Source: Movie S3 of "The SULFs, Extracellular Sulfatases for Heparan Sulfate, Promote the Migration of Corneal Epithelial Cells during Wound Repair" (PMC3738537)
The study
SULF1 and SULF2 are secreted enzymes that remove 6-O-sulfate from heparan sulfate chains and so can alter growth factor and Wnt signalling. The authors test what they do in corneal wounds in mice and in scratched cultures of mouse and human corneal epithelial cells.

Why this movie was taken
It is one of three matching movies of primary mouse corneal epithelial cells (wild-type, Sulf1−/− and Sulf2−/−); this one shows Sulf2−/− cells. Cells were grown to a confluent monolayer on a plate coated with extracellular matrix, then scratched with a 10 µl pipette tip. Single panel, transmitted light (described as bright-field), 10× objective, 37°C and 5% CO2; no fluorescent marker. The scratch is the vertical cell-poor band in the first frame. Methods give one image every 15 min and the legend 24 h of filming, but the file has 265 frames, so the true interval is uncertain. No printed clock or scale bar.

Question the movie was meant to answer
How do corneal epithelial cells lacking SULF2 behave after a scratch, and how fast, if at all, do the wound edges move?

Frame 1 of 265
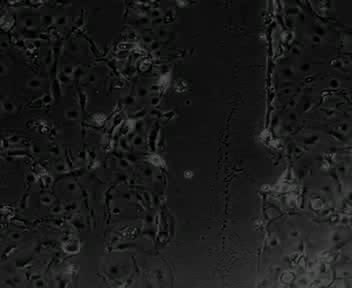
Two sheets of Sulf2−/− corneal epithelium face each other across a fresh scratch on matrix-coated plastic. The cells are broad and flat, with dark nuclei widely spaced through thin, faint cytoplasm, as expected of spread primary keratinocytes.

In other corneal wounds, injury releases ATP and EGFR ligands; cells at the margin then extend lamellipodia, renew integrin adhesions and pull followers along through cell–cell junctions, so early closure relies on migration more than division. Heparan sulfate on the cells and in the matrix holds many of the growth factors and Wnts involved, and its 6-O-sulfates help set how tightly. Without SULF2 these cells should keep more 6-O-sulfate, although SULF1 may compensate. The movie asks whether they can still mount a migratory response, and its speed means something only beside the wild-type movie.

For now the tissue is injured but has not visibly responded. One margin is straight and thick-rimmed along much of its length, probably where the tip folded or compacted the sheet; the other is ragged. Bright rounded clumps on both margins are probably damaged or detaching cells. The gap holds only a few rounded bodies and a dotted track, probably a tip score or matrix residue, and no broad lamellipodia clearly enter it.

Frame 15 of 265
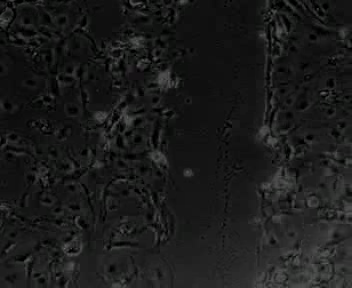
The two Sulf2−/− sheets respond differently to the scratch. The ragged margin is still, and no lamellipodium clearly enters the gap from it. The opposite sheet is already moving: below the straight rim, the bright clump beside a notch in the margin shifts into that notch, and cells behind it drift toward the wound in step. The straight rim hardly moves, so follower motion here begins before that part of the edge advances. The rounded body in the gap has neither spread nor travelled, so it is probably a damaged cell or debris.

Deep in the ragged sheet, cells also edge toward the wound, while a strip nearer the margin slips slightly away from it. A cut sheet that loses tension at its edge could recoil like this, although compression makes such small shifts uncertain. A small refractile body beside the ragged margin's clump now lies against it.

Only the ragged front and the straight rim therefore show a lag of the kind known from other corneal wounds, where a latent phase precedes migration (PMC4725353). It is too early to attribute it to SULF2 loss, since wild-type margins may lag too.

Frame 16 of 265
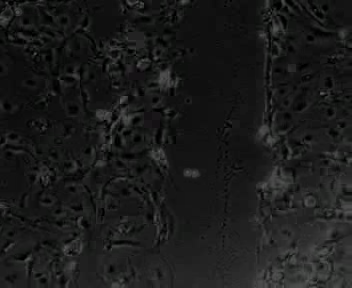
The opposite Sulf2−/− sheet takes another step toward the wound while the ragged margin stays still. Below the straight rim, the margin clump and the cells behind it move inward together, but the rim itself hardly shifts. Deep in the ragged sheet, cells inch forward again as the strip nearer its margin slips back. The lag therefore belongs to particular stretches of edge, not to the whole epithelium.

The one abrupt change is in the gap, where the rounded body now appears as a touching pair. A mitotic cell could split this fast, but its daughters should be smaller and lie on either side of the mother's position. Here one body stays in place and a second of similar size sits beside it, so a loose cell drifting in and settling is more likely. A compression ghost of a single body that moved is also possible. Either way, neither body has flattened onto the matrix, so this is not evidence of wound closure or of a SULF2 effect.

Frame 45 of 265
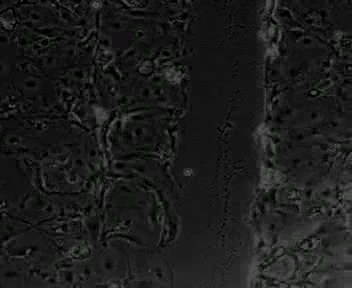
Both Sulf2−/− sheets are now closing the wound, as the ragged margin leaves its pause and joins the opposite one. The ragged margin creeps forward along most of its length, carrying its refractile clump with it. The opposite sheet advances about as far below its straight rim, where the notch in the margin fills in, with a smaller shift of the clump above. The dotted track and the rounded body in the gap stay put, so this is tissue movement rather than stage drift.

No cell breaks away, which fits a connected sheet. Long curved ridges sharpen behind the ragged margin where forward-moving deep cells meet a strip that at first slips back from the wound, before that strip too reverses and moves forward. The ridges are therefore probably folds or crowded borders made by converging cells. The straight rim is breaking up near its upper end, perhaps as compacted cells respread, but elsewhere it persists and may hold that edge back.

The cells can therefore migrate without SULF2; whether they are slowed needs the wild-type movie. The gap's second body soon vanished, so it was a transient floater or compression ghost, not a settled cell or a daughter.

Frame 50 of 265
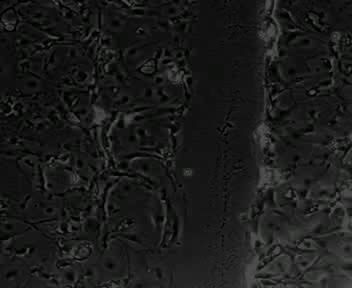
The Sulf2−/− sheets keep closing the wound by slow, collective creep, with no burst of speed. The ragged margin edges forward, and its refractile clump and the long curved ridges behind it move the same way, while the body in the gap and the dotted track stay put. Shared movement of edge and rear fits cells still mechanically coupled, with followers drawn along rather than margin cells escaping.

The opposite sheet moves unevenly: its straight upper rim hardly shifts, while cells behind the lower margin move in about as fast as the ragged edge. Below the rim a small knob projects into the gap. A small round body has ridden on this stretch of margin since the start, moving with it, so the knob is more likely a loosely attached cell or debris carried by the edge than a new protrusion.

Many cell borders sharpen together late in the interval, which is a compression refresh, so the apparent new cell outlines in the lower part of that sheet are not evidence of sudden remodelling. Continued advance shows motility without SULF2, not whether its rate is normal.

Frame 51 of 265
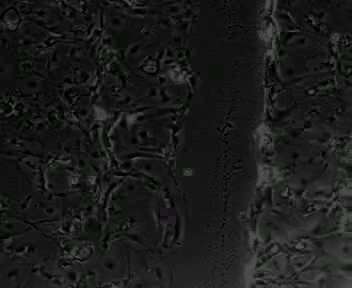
Both Sulf2−/− sheets take another small step into the wound, and follower cells move as well as the margin. Along the upper part of the ragged margin, the edge, its refractile clump and the ridges behind it shift forward together, while the gap's body and dotted track stay fixed. In the opposite sheet, several nuclei and bright cells behind the lower margin move toward the gap, some farther than the edge beside them, which advances little.

This supports a coupled sheet. Followers gaining on a slow edge suggests that they crawl actively, perhaps with cryptic lamellipodia as in other epithelia, rather than only being towed, though one blocky interval cannot prove it. The straight upper rim still barely moves.

The knob stays in place with no clear spreading, so a rounded, loosely attached cell is now as likely as a protrusion. A second bright spot deep in the ragged sheet is blocky, so I would not call it a division.

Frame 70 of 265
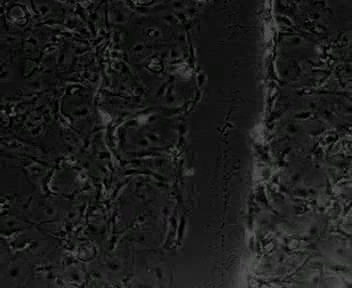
Both Sulf2−/− sheets keep closing the wound at a fairly even, slow pace, and they remain connected. The ragged margin advances along most of its length, bulging furthest beside its refractile clump, and now almost touches the stationary body in the gap. That body still has not spread, so debris or a dead cell remains likeliest.

The opposite sheet lags along its straight upper rim, which looks more broken lower down but has gained little ground. Beneath it, the large margin clump and lower edge creep inward. A small bright body behind them moves further toward the gap than the edge does, as do some deeper cells in the ragged sheet. This strengthens the case for active crawling by followers, with the compacted rim probably acting as a brake.

The knob fades as the lower edge approaches it, so it never became a leader cell; it may have been absorbed or lost. The second bright spot deep in the ragged sheet is gone, which further argues against division.

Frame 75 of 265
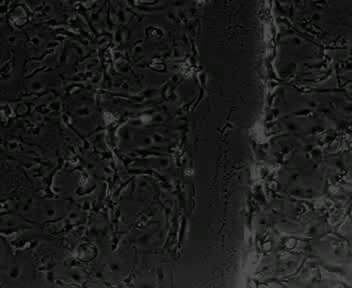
Both Sulf2−/− sheets keep creeping at similar speed, except along the straight rim. On the ragged side the refractile clump and the bulge beside it edge forward, and two bright cells well behind the margin shift the same way, slightly farther than the edge. That again fits followers crawling within a coupled sheet.

Lower down, a faint thin border now lies ahead of the dark marginal ridge, level with the stationary body. It is probably a flat lamella at the true front, with the ridge a thicker fold or cell border behind it. If so, the ridge understates how far this sheet has advanced. The body does not spread as the front reaches it.

Opposite, the straight rim and the clump at its end barely move, but the clump below advances about as far as the ragged one, and the cells behind it keep pace. The rim still looks like a local brake, not a stall of the whole sheet.

Borders across both sheets sharpen in one step, a compression refresh, so the clearer outlines are not new junctions, and the lamella may have formed earlier.

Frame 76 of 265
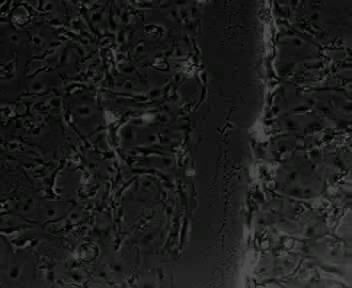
The ragged Sulf2−/− sheet takes another small step into the wound, and much of its depth moves together. The margin beside the refractile clump edges forward, and a bright cell in mid-sheet and several nuclei shift the same way by a similar distance or slightly more, with less movement farthest back. The dotted track stays fixed, so this is tissue movement. Such broad, nearly uniform motion fits cells coupled through their junctions while followers generate some of the traction, though towing alone is not excluded.

The body in the gap, until now stationary, seems displaced slightly forward. The front reached it recently, so it may be getting nudged, which would suit loose debris better than an attached cell. The shift is near the limit of the compression, however.

Opposite, the straight rim and the clump at its end hold still, while the lower clump and the cells behind it move toward the gap nearly as far as the ragged edge. Closure is therefore lopsided only along the rim. One nucleus of a close pair in the ragged sheet is lost at a compression block, not through a cellular event.

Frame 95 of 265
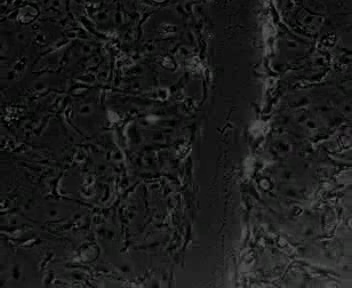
The Sulf2−/− sheets keep closing the wound at much the same slow pace. On the ragged side, the refractile clump and two bright cells deep in the sheet move forward by similar amounts while the dotted track stays fixed, so motion still runs through the whole coupled layer. The dark ridge of the bulge gains less, but a thin border ahead of it keeps pace, probably a flat lamella. The long arched ridge behind the lower margin breaks into short pieces, probably as folded or tense borders rearrange while cells spread.

The body at the front disappears early in the interval without spreading; it was probably loose debris swept off or overrun, though compression may have erased it.

Opposite, the lower margin clump creeps into the gap as far as the ragged one, while the upper clump loses its pointed outline and hardly advances. The lower stretch of the straight rim fragments, and thin pointed outlines now jut from it into the gap. The thick rim barely moves, so cells beside it are probably starting to spread past it. A cell behind the lower clump now looks sharply round: loosening or entering mitosis are both possible, and I see no division.

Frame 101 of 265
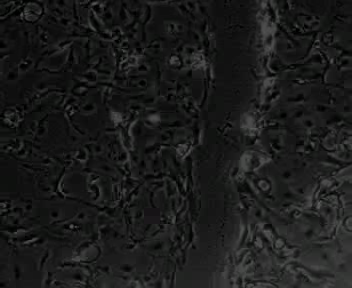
The Sulf2−/− sheet opposite the ragged margin now does more of the work. Its upper clump, which had lagged, moves into the gap by clearly more than the ragged edge does, while the dotted track stays fixed. The lower clump also advances, and broadens toward the wound with a clearer, angular outline. This could be margin cells spreading beneath attached debris as the fragmented rim loosens its hold. The thick straight rim above has not moved, although pointed outlines still jut from it into the gap.

On the ragged side, the upper clump and the two bright mid-sheet cells creep forward together, a rounded cell behind the clump gains on it, and the ridge of the bulge stays where it was. A thin rim stands out ahead of the lower clump, probably a flat lamella at the true front, although it was faintly present before.

Several outlines sharpen in one compression refresh followed by near-identical frames, so the stepwise timing is not cellular. A bright cell mid-sheet fades at a blocky patch, which is no evidence of death. The round cell behind the lower clump remains single, with no sign of division.

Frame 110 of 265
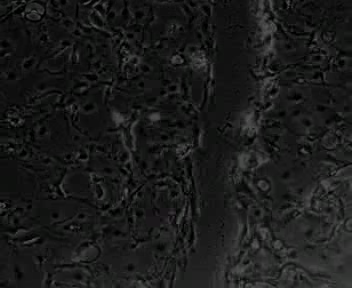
Both Sulf2−/− sheets keep creeping at their slow pace, and the gap narrows only slightly. On the ragged side the upper clump, the rounded cell behind it and the two bright mid-sheet cells move a little toward the wound, while the ridge of the bulge and the dotted track stay fixed. The sheet therefore still travels largely as a coupled layer, with the rounded cell again gaining slightly on the clump.

The opposite sheet makes similar small gains. Its upper clump, after the larger advance just before, now moves little, and the lower clump inches forward. Ahead of the thick rim, which stays put, the faint front edges into the gap. Cells may be spreading past the compacted rim rather than waiting for it to move, although this faint zone is near the limit of the compression.

The round cell behind the lower clump stays round and single. It has now lasted at least three-quarters of an hour to nearly an hour and a half since frame 95, depending on the true interval, making mitosis less likely than a loosely attached or dying cell. Folded borders deeper in that sheet change texture, but blocky compression prevents reading this as remodelling.

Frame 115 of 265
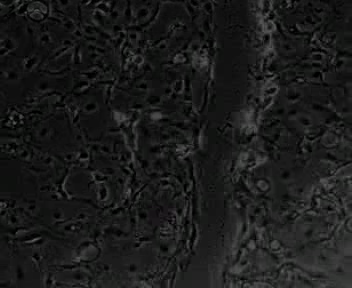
The ragged Sulf2−/− sheet is still carried forward more by its followers than by its bulging upper margin. Far behind the edge, a large rounded cell moves toward the wound farther than anything near the front, and the curved borders around a broad flat cell also advance, while the ridge of the bulge and the dotted track stay fixed. The lower ridge keeps pace with the flat cell, so the stall is local. Such a gradient suits followers pulling on the matrix themselves; pure towing would not make them gain on the edge. The cells behind the bulge should be getting crowded, unless a thin lamella has advanced unseen ahead of the ridge.

Opposite, the small bright cells behind the lower edge again inch inward, while both clumps, the straight rim and the faint front ahead of it gain almost nothing in this short interval.

The round cell behind the lower clump is still single and undivided, further weakening mitosis. Stripes in the lower ragged sheet and the flickering outline beside the lower clump are compression effects, not ruffling or remodelling.

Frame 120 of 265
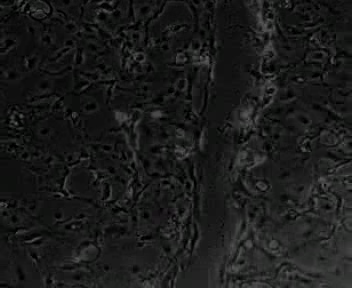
The Sulf2−/− sheets keep creeping inward without changing pace. In the ragged sheet the large rounded cell far behind the edge again gains more ground than the margin, while the broad flat cell, the two mid-sheet bright cells and the lower ridge inch forward by smaller amounts and the bulge stays still. The sheet is still coupled, with its followers probably crawling against a slow stretch of front. Opposite, both clumps edge into the gap slightly farther than the ragged clump does, and the small bright cells behind the lower edge follow, while the thick straight rim holds.

A small round body appears just behind the bulge, above the lower clump, and stays. A cell rounding up, loosening or settling debris could each explain it; it emerged at a compression block, so its timing is unreliable.

The long-lived round cell behind the opposite clump now looks oval. Division would need two separating daughters, and none is visible, so tilting or deformation of a loosely attached cell remains likelier.

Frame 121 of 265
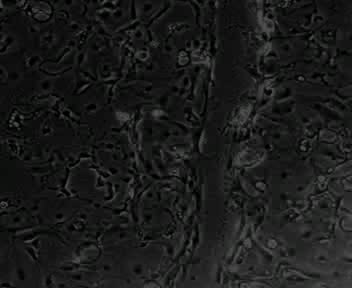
The Sulf2−/− epithelium keeps moving into the wound from both sides at its usual pace. The picture changes more than usual because a compression refresh sharpens it, but the cells move no farther than in earlier steps, so this is not a burst of migration. In the ragged sheet the large rounded cell far behind the edge and the borders of the broad flat cell move forward about twice as far as the mid-sheet bright cells, and the bulge scarcely gains. Rear cells are therefore still gaining on the front, as expected if followers generate their own traction.

Opposite, both clumps extend slightly into the gap and the round cells behind the lower edge inch the same way. Ahead of the fragmented rim, a thin, faint zone with slender, converging outlines now stands out well inside the gap. It is probably flat lamellae or elongated cells that have spread past the rim, though they could have formed earlier.

The rounded cell behind the ragged upper clump now resembles two stacked bodies. Division is possible, but a newly resolved neighbour is as likely. The small body I said had stayed behind the bulge is gone amid blocky patches, so it was probably transient or an artefact.

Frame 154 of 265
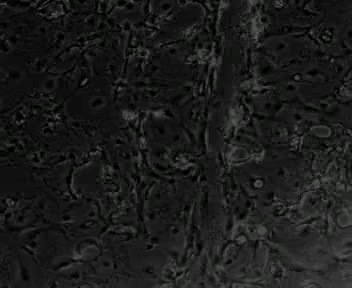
Both Sulf2−/− sheets close the wound, and the once-lagging opposite side now does at least as much of the work as the ragged one. The thick upper rim breaks into short segments and shifts inward behind the thin front already ahead of it, while both clumps below it move about as far into the gap. The ragged clump gains slightly less, and the bulge hardly at all. Cells at the rim may have respread or loosened the fold; the order cannot be resolved. The wound narrows clearly along its length, and near its lower end the margins now lie close, though contact is not certain.

In the ragged sheet, a rounded cell far behind the edge again outruns the margin. Between its clump and bulge, a broad strip narrows into several ridges parallel to the edge. This fits the crowding expected when crawling followers press on slower margin cells, though compression blurs the detail.

The stacked bodies crumple against the clump without separating, weakening the case for division. The round cell opposite is still single, so mitosis is now very unlikely. The advance is gradual, so nothing suggests a late burst.

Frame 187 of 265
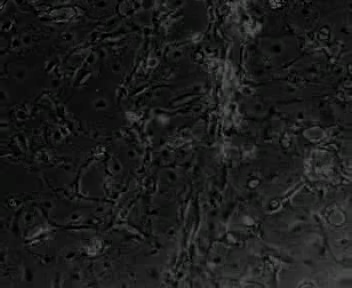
The Sulf2−/− sheets now meet across most of the wound, converting it from an open gap to a seam. The lower and middle stretches lose their clear strip first and the upper part follows, as if zipping upward; a narrow strip may remain at the top, where bright clumps hide the edges. The sheet opposite the ragged one covers more ground this time: several rounded bodies in it move inward by roughly twice as much as the ragged sheet's mid-layer cells.

After contact, rounded bodies nearest the lower seam almost stop while an oval one farther back keeps coming. This fits contact inhibition at the front, with new junctions probably forming, though neither is resolved here. Ridges pointing toward the wound persist behind the ragged margin, perhaps folds or stretched borders as the load redistributes.

The once-round cell opposite still has no daughters, so closure here shows no sign of depending on division. SULF2 is dispensable for closure, but its effect on rate needs the wild-type movie.

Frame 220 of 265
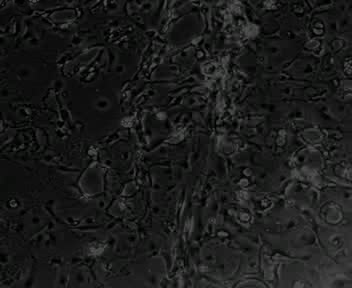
The joined Sulf2−/− epithelium is slowing and rearranging rather than still closing a gap. The sheet opposite the ragged one keeps a little momentum: the oval cell that was catching up travels a short way further, then nearly stops near the bodies by the seam. This supports contact inhibition spreading back from the front. The seam itself shifts slightly into the ragged side, whose clumps near the middle drift backward. The opposite sheet is probably pushing, though released tension could also do this.

Behind the lower seam, small bright bodies gather in a column and one gains a surrounding outline. Crowding-driven extrusion or dying cells are possible; the two now beside each other could be daughters, but compression blocks hide how they arose. In the ragged sheet a clear area narrows into a compact polygon, probably a cell or pocket squeezed by neighbours. A larger clear oval near the top also lies inside the ragged sheet, separated from the seam by a band of cells, and it was there before the margins met. It is a flat cell, a fluid pocket or a hole within the sheet, not unclosed wound. No clear strip remains along the upper seam, so closure now looks complete along the whole wound.

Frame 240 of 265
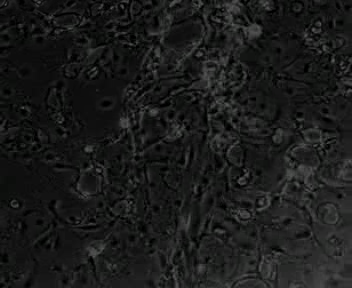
The joined Sulf2−/− epithelium is now compacting around its seam. The opposite sheet's rear cells still drift slightly toward the seam and the ragged sheet's clumps keep sliding backward, while a broad flat cell deeper in that sheet inches forward. Tissue between them is therefore squeezed from both sides, more consistent with pushing by the opposite sheet than with simple recoil. The compact polygon in the ragged sheet shrinks further and a smaller clear pocket beside it is lost, as expected if neighbours compress or fill them.

In the column behind the lower seam, the uppermost body dwindles early, leaving small beads against its neighbour, and a fainter body below fades. Fragmentation fits dying cells or debris, and makes my suggestion of daughters less likely. Nearby, an oval outline gradually becomes distinct beside the seam clump, perhaps a cell rounding, swelling or domed by crowding.

The large clear oval inside the ragged sheet persists near the top, while the seam beside it stays closed.

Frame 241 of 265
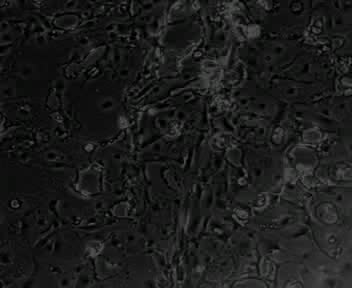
The joined Sulf2−/− epithelium stays compacted around its seam, and this step mostly reveals structure already there. Outlines sharpen across both sheets in a single compression refresh while most nuclei and rounded bodies barely move, so this is not a burst of remodelling.

The clearer view supports squeezing. Narrow outlines lie nearly parallel to the lower seam, as expected if cells or folded borders are flattened between two opposing sheets. The oval beside the seam clump is now a teardrop, slightly nearer the seam, tapering toward the small beads below it. It may be a cell deformed by crowding or one shedding fragments; the sharper taper makes simple swelling or rounding for mitosis less likely. Farther back, an oval body shows two lobes within one surrounding halo. Nothing separates, so it is no evidence of division.

The clear area near the top keeps a bounded lower edge inside the ragged sheet. With neither a nucleus nor a crossing border visible, it could be a flat cell, a fluid pocket or a hole in that sheet.

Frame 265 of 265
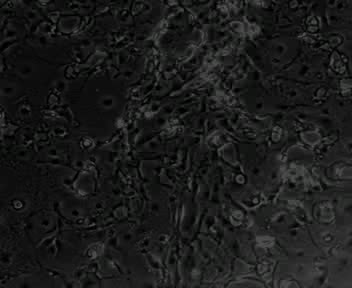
The Sulf2−/− epithelium ends as a joined, crowded layer that still shifts slowly. The teardrop and the bodies behind the lower seam drift into the ragged side, where the polygon and clump near mid-seam slide back by a similar or smaller amount. The broad flat cell's nucleus stays almost still, so tissue between is still being squeezed, probably by pressure from the opposite sheet.

The teardrop keeps a thin link to a single round body below it, so my idea that it was shedding fragments is weakened. Nearby, one body gradually rounds into a ring while its neighbour's halo opens into an arc around a small bead; deterioration or extrusion is plausible. The two-lobed body has not divided.

The clear area inside the ragged sheet near the top is less sharply bounded, but the seam beside it shows no remaining gap. If the movie spans 24 h, the margins met across most of the wound by roughly 17 h. SULF2 is therefore not required for migration or closure; only comparison with the wild-type movie can show whether its loss slows it.

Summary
Primary Sulf2−/− corneal epithelium closed the scratch as two cohesive sheets. The file shows only 53 successive images, each held for five frames. Times here assume 24 h of filming (about 28 min per image); at 15 min per image the film would last 13 h and times would be about half as long. The sheets did not start together. Below its straight rim, the opposite sheet moved inward from the first images, while the ragged margin held still until about frame 25 (2 h) and the rim until about frame 75 (7 h). The gap then shrank fairly evenly, to roughly three-quarters to nine-tenths of its starting width at frame 51, about 40–60% at 101 (9 h) and a tenth to a fifth at 154 (14 h). From about frame 95 the opposite sheet did much of the closing in the upper wound, spreading a thin front past its thick rim while the ragged bulge stalled. Margin and rear cells moved together, which fits junctional coupling with followers probably crawling too. I saw no cells break away and no convincing division. The sheets met across most of the wound by frame 187 (17 h) and no gap remained by about 217. Motion then slowed, the seam shifted into the ragged sheet and cells crowded around it. A clear oval near the top lay inside the ragged sheet, not in the wound.

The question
Partly answered. Cells lacking SULF2 migrate collectively from both sides at a slow, fairly steady pace until the wound is shut (frames 1, 51, 101, 154, 187 and 217). SULF2 is therefore not required for migration or closure in this culture. In the matching wild-type movie, a somewhat narrower gap stayed about nine-tenths open until about frame 50, then narrowed faster and shut by about frames 120–145, against about 135–190 here. Thus this Sulf2−/− wound narrowed earlier but finished later. With one field each and unequal starting widths, that does not establish slower edges; replicates are needed. The uncertain interval and missing scale bar prevent a firm speed, and compression hides lamellipodia and small steps. Nothing here measures heparan sulfate sulfation, growth factor or Wnt signalling, or compensation by SULF1.

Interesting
1. Rear cells moved toward the wound before parts of the margin did (frames 1–25) and later gained on it (frames 51, 115, 121, 154), while ridges formed where cells converged. Wild-type followers also moved before their front. Followers may generate their own traction and crowd a slower front. Moderately sure; test with traction force microscopy, mosaic membrane labelling to find cryptic lamellipodia, and Rac inhibition in followers only.

2. The straight, compacted rim barely moved at first, and a thin front then spread past it between about frames 80 and 154. The straight margin in the wild-type movie also held still until about frame 85, so scratch geometry could masquerade as a genotype effect. A fold or an actomyosin cable could be responsible. Low to moderate confidence; image F-actin and phospho-myosin, ablate the rim, and compare with barrier-removal wounds in both genotypes.

3. After contact, the ragged sheet's clumps slid backward while cells near the seam compacted and rounded bodies collected (frames 220–265). Unequal sheet pressure may displace the seam, and crowding may drive extrusion. The displacement is fairly sure, extrusion much less so; test with nuclear tracking, E-cadherin and caspase reporters, and Piezo1 or sphingosine-1-phosphate inhibition, in wild-type cells too.

